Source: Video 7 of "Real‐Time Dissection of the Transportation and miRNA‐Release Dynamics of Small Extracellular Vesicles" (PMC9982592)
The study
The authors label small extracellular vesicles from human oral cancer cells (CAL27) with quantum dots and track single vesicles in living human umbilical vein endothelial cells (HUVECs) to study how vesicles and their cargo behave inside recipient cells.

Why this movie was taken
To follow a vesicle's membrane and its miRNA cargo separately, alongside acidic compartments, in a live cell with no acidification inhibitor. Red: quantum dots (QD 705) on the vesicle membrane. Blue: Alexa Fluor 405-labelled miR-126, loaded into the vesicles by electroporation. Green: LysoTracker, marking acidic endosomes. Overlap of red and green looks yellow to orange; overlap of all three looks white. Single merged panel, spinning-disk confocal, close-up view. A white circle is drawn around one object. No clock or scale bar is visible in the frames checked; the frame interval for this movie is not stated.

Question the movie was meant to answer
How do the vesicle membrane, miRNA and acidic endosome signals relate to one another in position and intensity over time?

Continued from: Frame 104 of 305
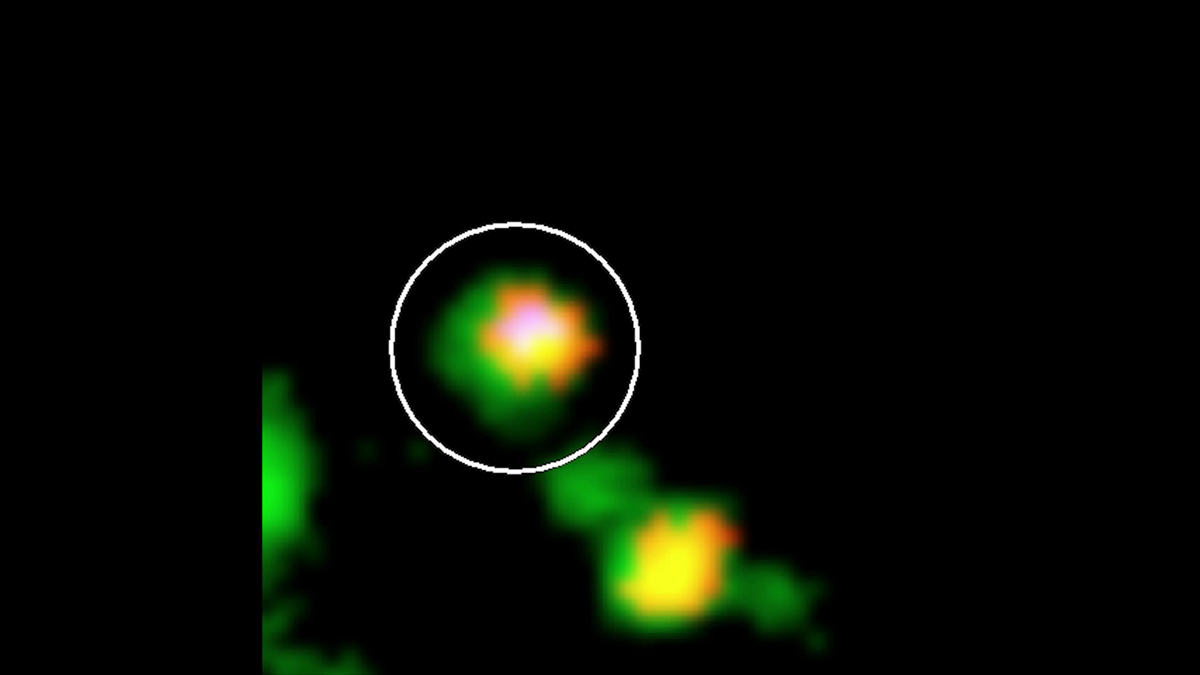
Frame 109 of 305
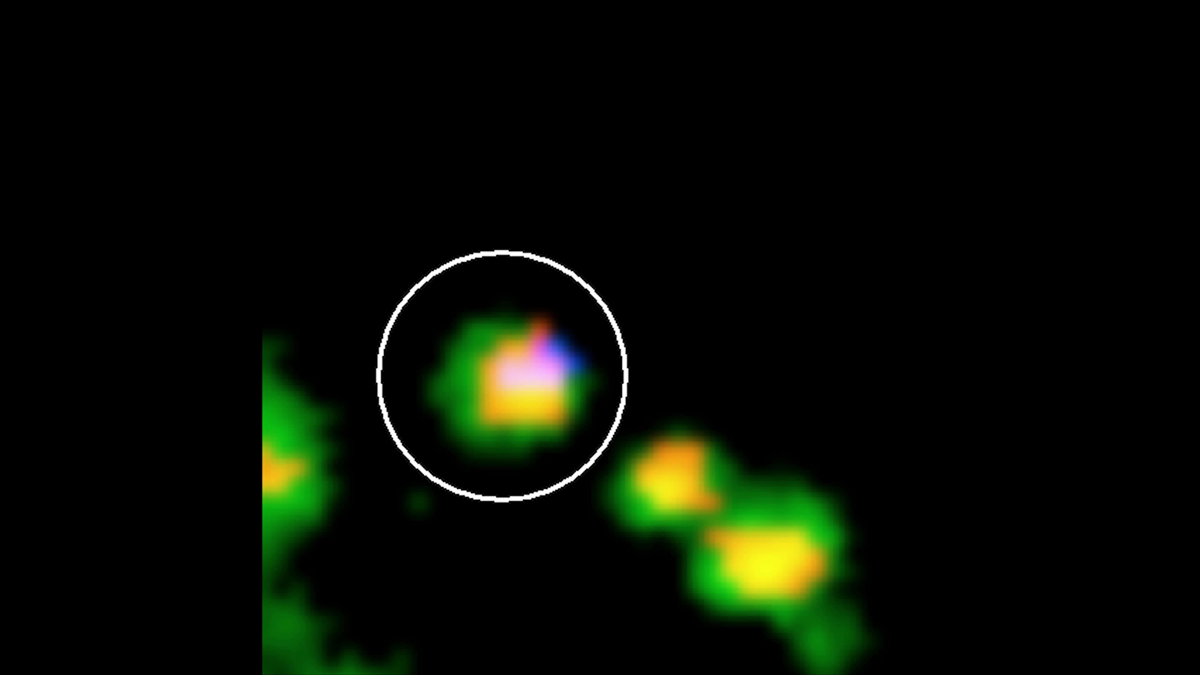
The small acidic compartment beside the circled endosome regains vesicle membrane, either by exchange with its larger partner or by its contents returning to focus. It stays joined to that partner by LysoTracker alone for several frames; quantum dots then abruptly span both, and one frame later the bridge breaks, leaving a distinct membrane core in each. Reversible fusion could divide membrane material this way. However, a separate acidic compartment across the field gains quantum-dot signal over the same two frames, which favours a shared focus change. The earlier apparent one-way transfer to the larger compartment now looks less likely.

In the circled endosome, miR-126 moves between edges of the membrane core, spreads broadly for one frame, contracts inside it, and now projects slightly past both membrane and acid signals. Most still overlaps quantum dots, and LysoTracker persists, so tumbling or channel timing remains likelier than escape. No neighbour shows miR-126, so any membrane exchange carried no detectable cargo.

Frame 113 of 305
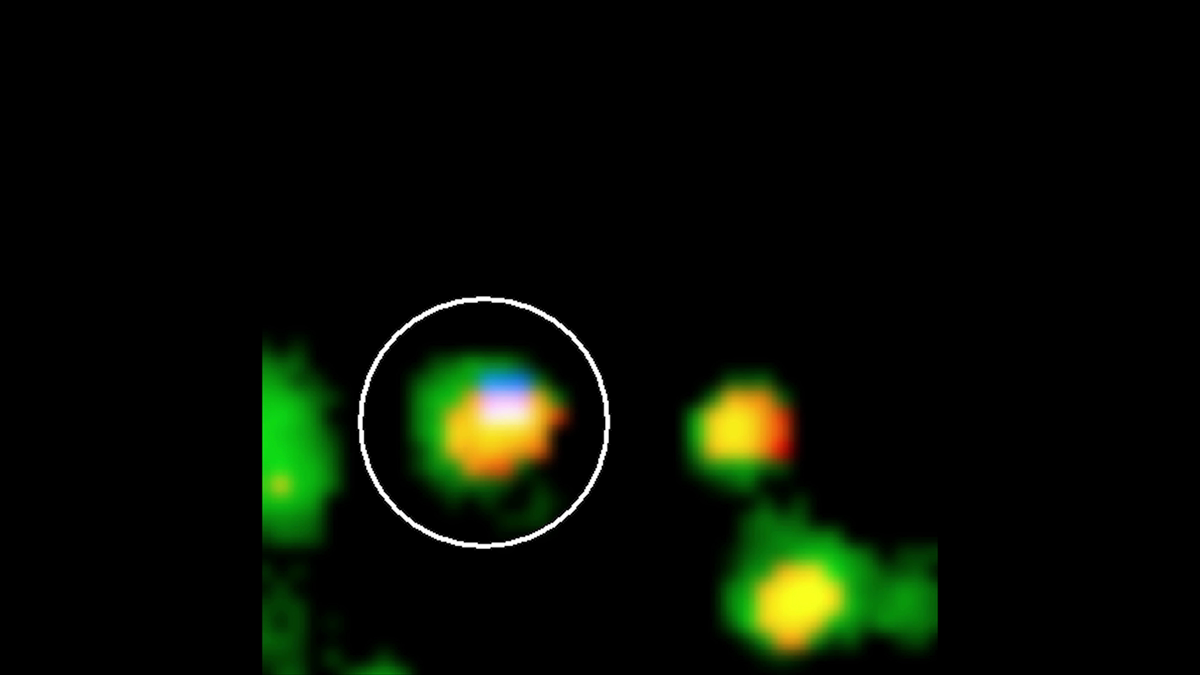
The small acidic compartment and its larger partner now undock. A thin projection of vesicle membrane first points from the small one toward the partner, then withdraws. A LysoTracker-positive neck thins over the next frames until a gap all but separates them, leaving only an acidic extension on the larger partner's side. Both keep strong quantum-dot cores, so each leaves acidic and membrane-loaded. This fits release of a tether or reversible fusion, but does not show whether membrane was exchanged; neither carries visible miR-126.

In the circled endosome, miR-126 withdraws from its outward projection into a compact spot within the membrane core, shifts toward the opposite side, and now lies partly beyond the quantum dots but still within LysoTracker. The cargo has therefore moved relative to the membrane label while staying in the acidic compartment, probably as the endosome tumbles or its lumenal contents rearrange. Quantum dots repeatedly edge past LysoTracker on the same side of this endosome and the small one, which suggests channel timing or offset rather than membrane budding.

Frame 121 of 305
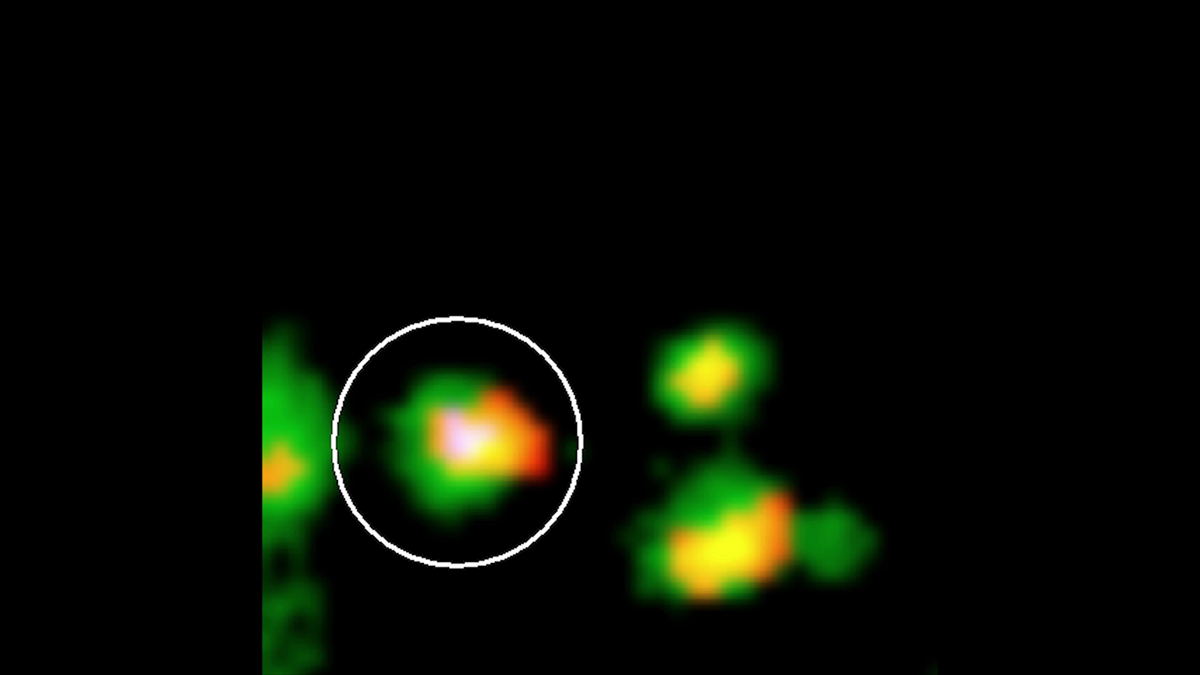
The small acidic compartment and its larger partner redock almost at once, so my earlier call of undocking was premature. Their LysoTracker-positive neck re-forms in the next sampled frame. Vesicle membrane then points from the small compartment into the neck, and quantum dots briefly join both cores. By the next sampled frame that membrane bridge has broken, and now only a faint acidic thread remains. Repeated contact favours a lasting tether or serial "kiss-and-run" over chance crowding. Both partners keep large membrane cores, so net transfer is not shown. A third acidic compartment stays pressed against the larger one yet gains no visible quantum dots, so contact alone does not guarantee membrane mixing.

In the circled endosome, miR-126 swings around the core's edge, probably through tumbling. Cargo and membrane label together briefly extend past LysoTracker; then miR-126 lies back in the acidic core while only quantum dots protrude. This quick reversal suggests motion between channel exposures, not escape.

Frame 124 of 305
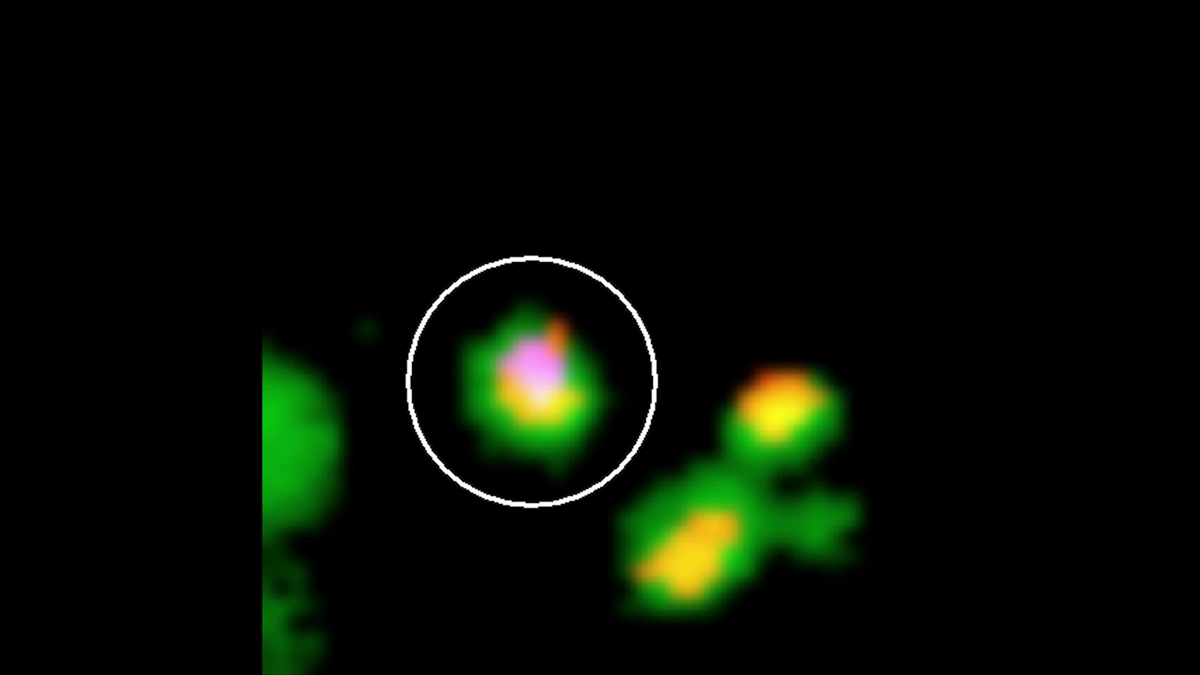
The circled endosome carries its miR-126 and vesicle membrane together through the cytoplasm, in small steps and then a longer one, probably by motor-driven transport. The quantum dots that protruded past LysoTracker are back inside the acidic area one frame later, supporting motion between channel exposures rather than membrane budding. miR-126 broadens along the membrane core, with one edge clearing the quantum dots but staying within LysoTracker; it then narrows at that same edge and broadens again, now mostly over membrane label. Tumbling or lumenal rearrangement still fits, and acidity persists throughout.

The small compartment and its larger partner lose their acidic thread, then the small one swings around and their LysoTracker margins rejoin. A tether would allow this, though chance re-encounter could too. Their quantum-dot cores stay separate. Membrane label from the larger partner briefly reaches the third compartment's edge and withdraws, so lasting transfer is not shown. The acidic compartment at the field's edge loses its small quantum-dot patch but keeps LysoTracker; focus or movement out of view could explain this.

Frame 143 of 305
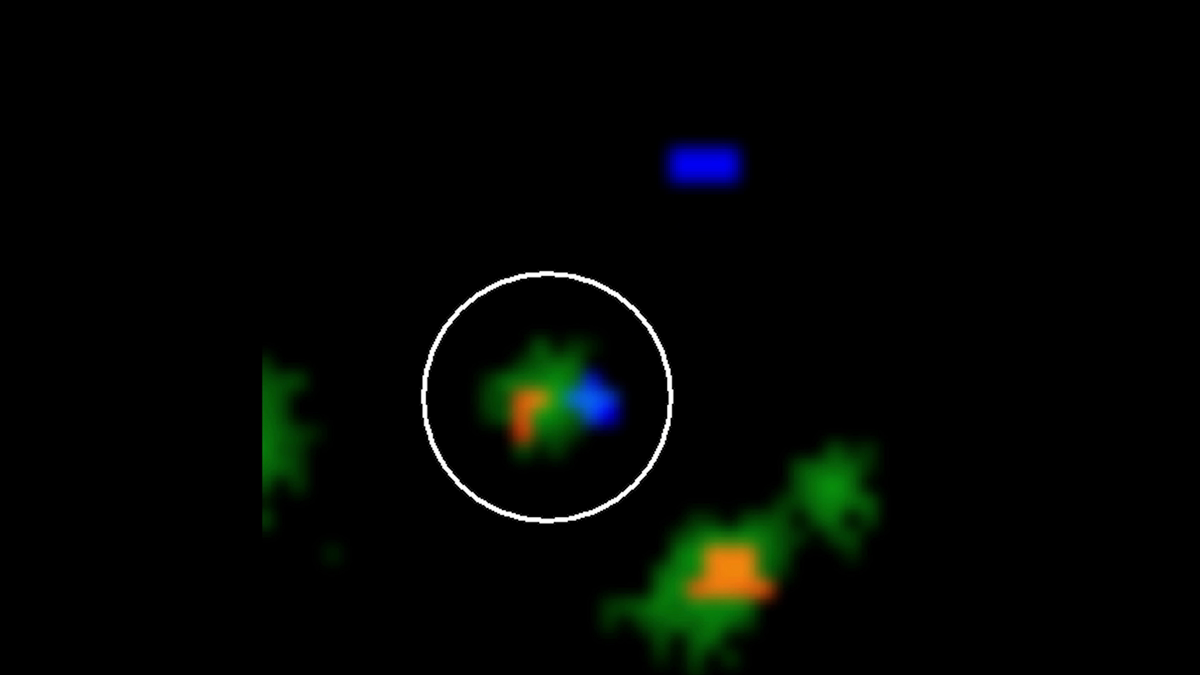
The HUVEC's endosomes dim twice, probably by dropping out of focus together. In a first one-frame dip at frame 141, the small compartment and its larger partner lose all visible quantum dots while staying LysoTracker-positive, and the circled endosome loses miR-126; these signals return in the next frame. By now LysoTracker dims in all of them and quantum dots shrink or vanish in several, so simultaneous rupture or neutralisation is unlikely.

In the circled endosome, miR-126 spends most of the interval on the side toward its neighbours, repeatedly projecting past membrane and acid signals and partly returning. It now sits apart from a small quantum-dot remnant. Cargo held at one side of the endosome, viewed at different focal depths per channel, would explain this, but release is not excluded; renewed overlap would argue against it. miR-126 also blinks out once at frame 135 while the other two signals stay strong, so single absences mean little. A separate miR-126 patch in signal-free cytoplasm appears only now, so it could be noise, another vesicle or freed miRNA.

The small compartment and its larger partner join by a broad quantum-dot bridge, split, and are bridged again just before the dimming. The smaller core shrinks in between but recovers, so net membrane transfer is not supported. Each shows one fleeting miR-126 speck, too brief to indicate transfer.

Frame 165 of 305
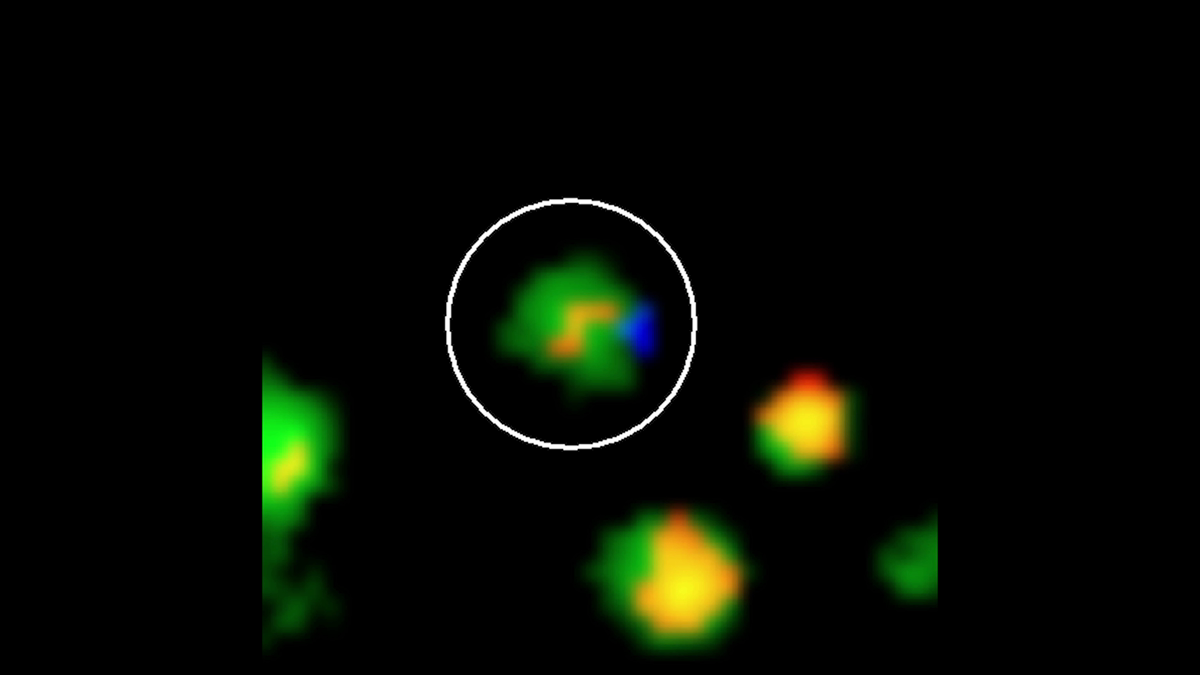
The HUVEC's circled endosome regains vesicle membrane and LysoTracker within about two frames, as do its neighbours, again favouring focus loss over rupture. Its miR-126 is slower to recover, returning strongly only by frame 147, then lying partly over membrane label. The isolated miR-126 patch lasts one more frame and disappears, so it gives no support for freed cargo. The small compartment and its larger partner briefly share a quantum-dot bridge, then part.

The small compartment, if it is the same one after dimming to faint LysoTracker, then docks with the circled endosome for several frames. Quantum dots join the two, and miR-126 leans toward the contact while lying entirely over membrane label. As they separate, the circled endosome jumps away and within one frame loses most of its quantum-dot area and about half of its LysoTracker area. Its miR-126 does not fall with them: it spreads beyond both for that frame, then shrinks to the edge patch seen now. The small compartment leaves quantum-dot-rich without visible miR-126.

"Kiss-and-run" could have passed membrane but not detectable cargo. Nearby endosomes stay bright, so a shared focus change does not explain the dimming. A tilt or depth change of this endosome, with cargo at one side, could; cargo separating from membrane is also possible.

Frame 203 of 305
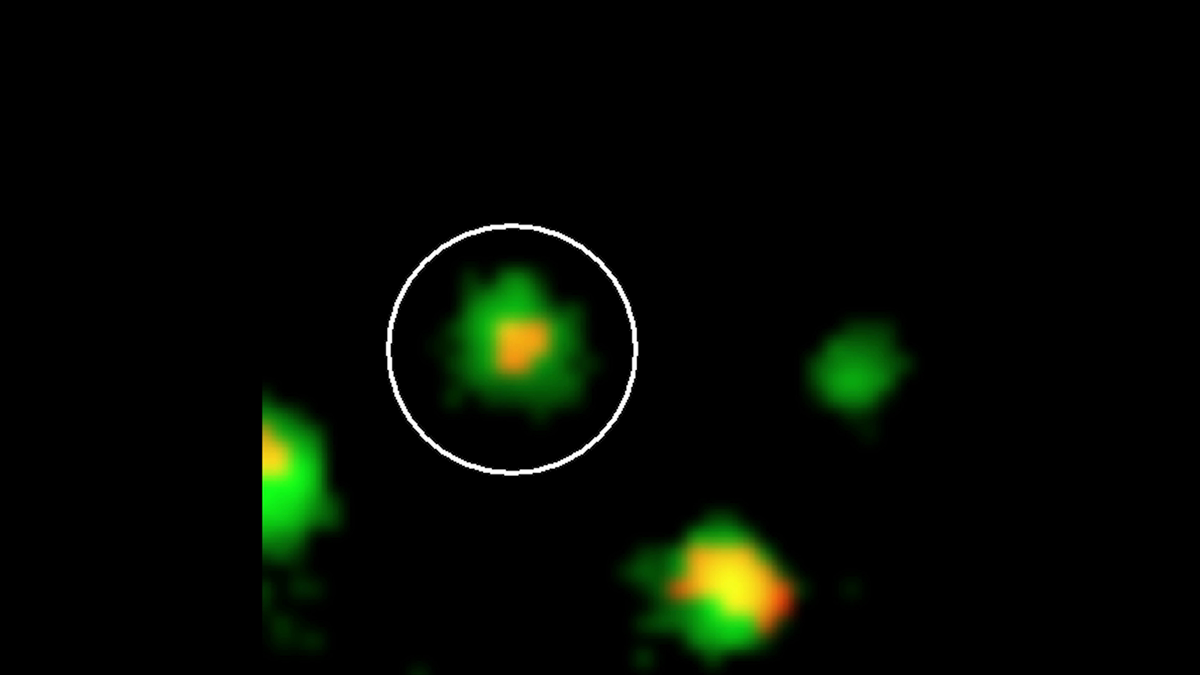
The HUVEC's circled endosome remains acidic overall, while its miR-126 becomes weak and intermittent and lies mostly off the membrane label. Early on, its quantum dots blink out in single frames and come back while neighbouring compartments stay bright, so its own depth or orientation is changing. miR-126 overlaps the core once more around frame 178, then appears mainly at the outer edge or just past LysoTracker, in fewer than half of all frames, and is now undetectable while a compact membrane core remains.

From about frame 182, LysoTracker and quantum dots black out for one or two frames at a time, in the circled endosome and to varying degrees in its neighbours, and then return. Organelles would not all neutralise and re-acidify this abruptly, so repeated focus loss is likelier, and none of these gaps shows rupture. Focus cannot easily explain the whole cargo decline, because miR-126 stays absent in several frames where the other signals are strong. Degradation or dispersal of cargo fits, but so does Alexa 405 bleaching toward the detection limit.

The circled endosome regained quantum dots with the small compartment well apart, so docking probably did not drain its membrane. The small compartment's membrane label fluctuates and is now absent as its LysoTracker dims. The larger one loses and regains its quantum dots several times, so such dips need not mean membrane breakdown.

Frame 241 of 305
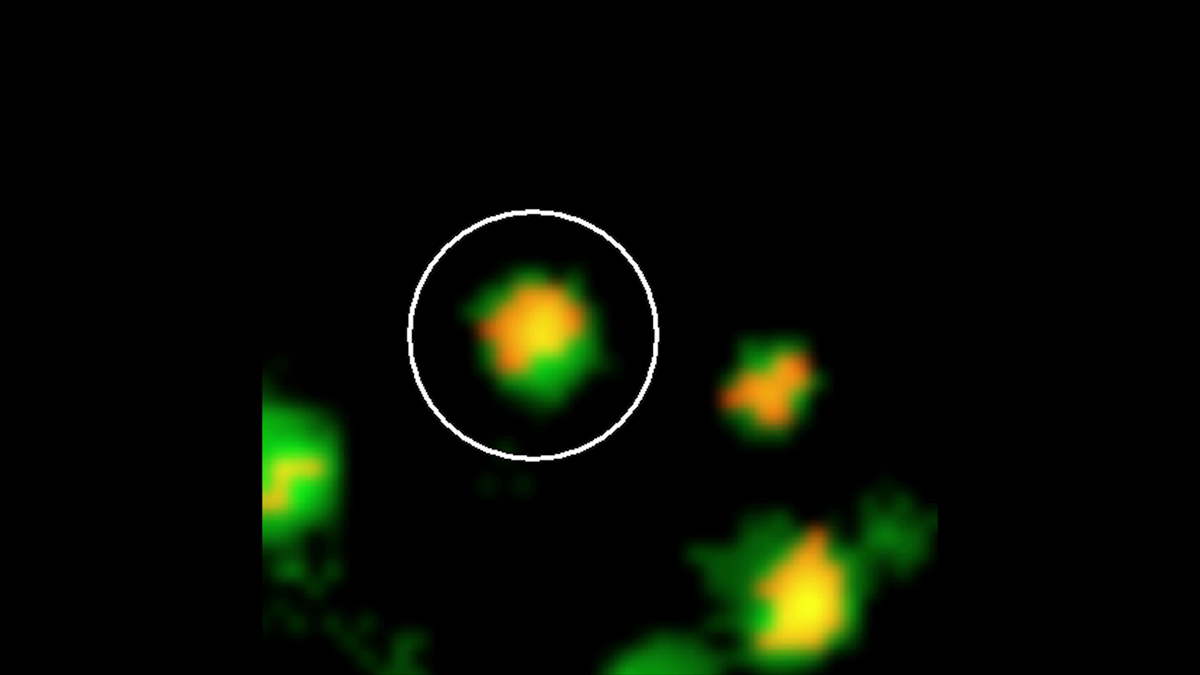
The HUVEC's circled endosome recovers vesicle membrane and acid signal while its miR-126 flickers at one side and then weakens. The quantum-dot core enlarges and LysoTracker stays strong with no further blackouts. miR-126 is visible in about three-quarters of frames, mostly as an edge patch off the membrane core and partly beyond LysoTracker, with stronger returns around frames 220 and 230. After a four-frame gap it comes back only as small patches, several of them over membrane label, and is absent now. Because membrane label rises as cargo falls, simple focal drift explains the weakening poorly. Separation of cargo from membrane, then dispersal or degradation, fits; so does Alexa 405 bleaching to near the detection threshold.

The one-sided offset is not a fixed channel error, since it was nearly absent for long stretches earlier while quantum dots and LysoTracker kept a steady relation. Cargo may occupy one side of the organelle, but the offset alone does not show cytosolic release. Persistent LysoTracker argues against lasting endosome rupture.

The small compartment shows membrane label on and off, fades to a faint LysoTracker trace, then refills with quantum dots over a few frames at nearly the same place. This fits a return to focus better than new membrane arriving. The larger compartment briefly extends membrane label toward a dim acidic neighbour, then retracts it, without visible lasting transfer.

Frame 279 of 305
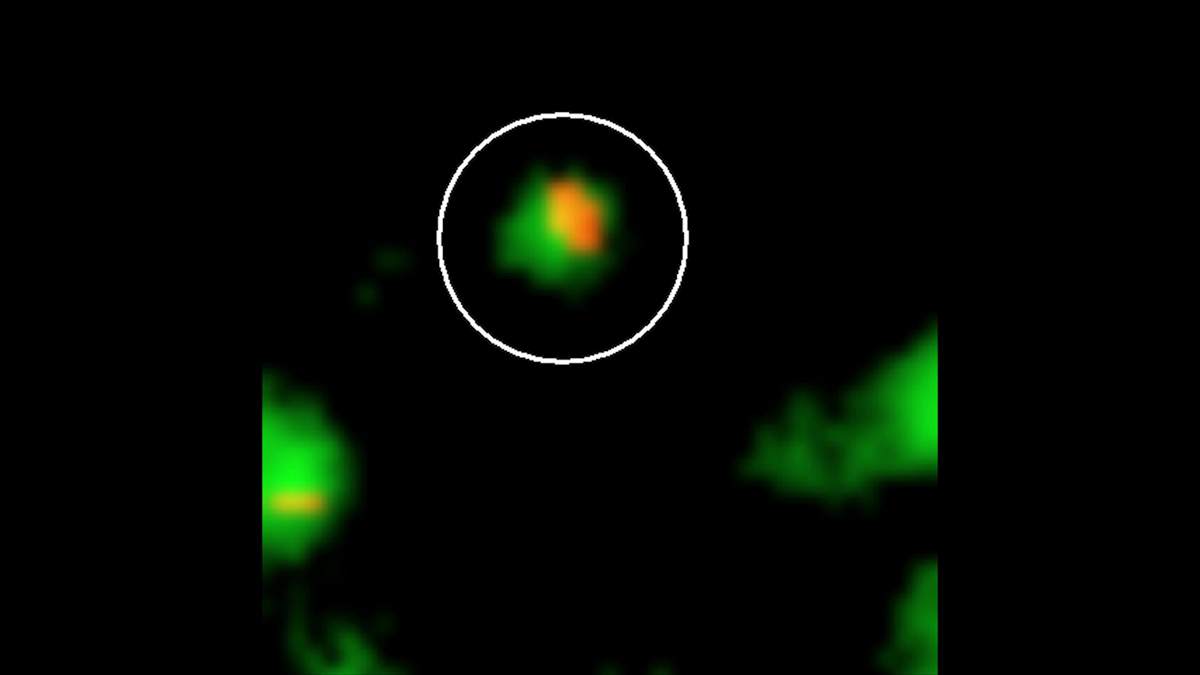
The HUVEC's circled endosome loses its last visible miR-126 during this interval while vesicle membrane and LysoTracker persist. At first miR-126 still flickers in nearly half of frames, usually as a small patch. In frame 244 it lies wholly outside both membrane and acid signals; later it appears beside or over the quantum-dot core, most clearly at frame 260, where it sits largely on membrane label within LysoTracker. Its best area here is only about half the best in the previous interval, and after frame 265 it is absent in every frame. The lone outlying patch could be cargo leaving, but similar patches reappear over the core afterward, so an endosome that tumbles or moves between channel exposures explains it as well.

The earlier gaps lasted at most five frames, so this longer absence is more than the usual flicker. Degradation, dispersal or escape of cargo could end the signal this way, and bleaching to below the display threshold fits the long decline too. Quantum dots shrink and change shape while LysoTracker persists, and the endosome moves away from its neighbours, so no lasting rupture is evident.

The small compartment loses and regains membrane label before becoming LysoTracker-only, again arguing against permanent membrane loss. The larger partner then leaves view or regroups; by now only acidic, membrane-free material lies nearby, making identities and exchange unresolvable.

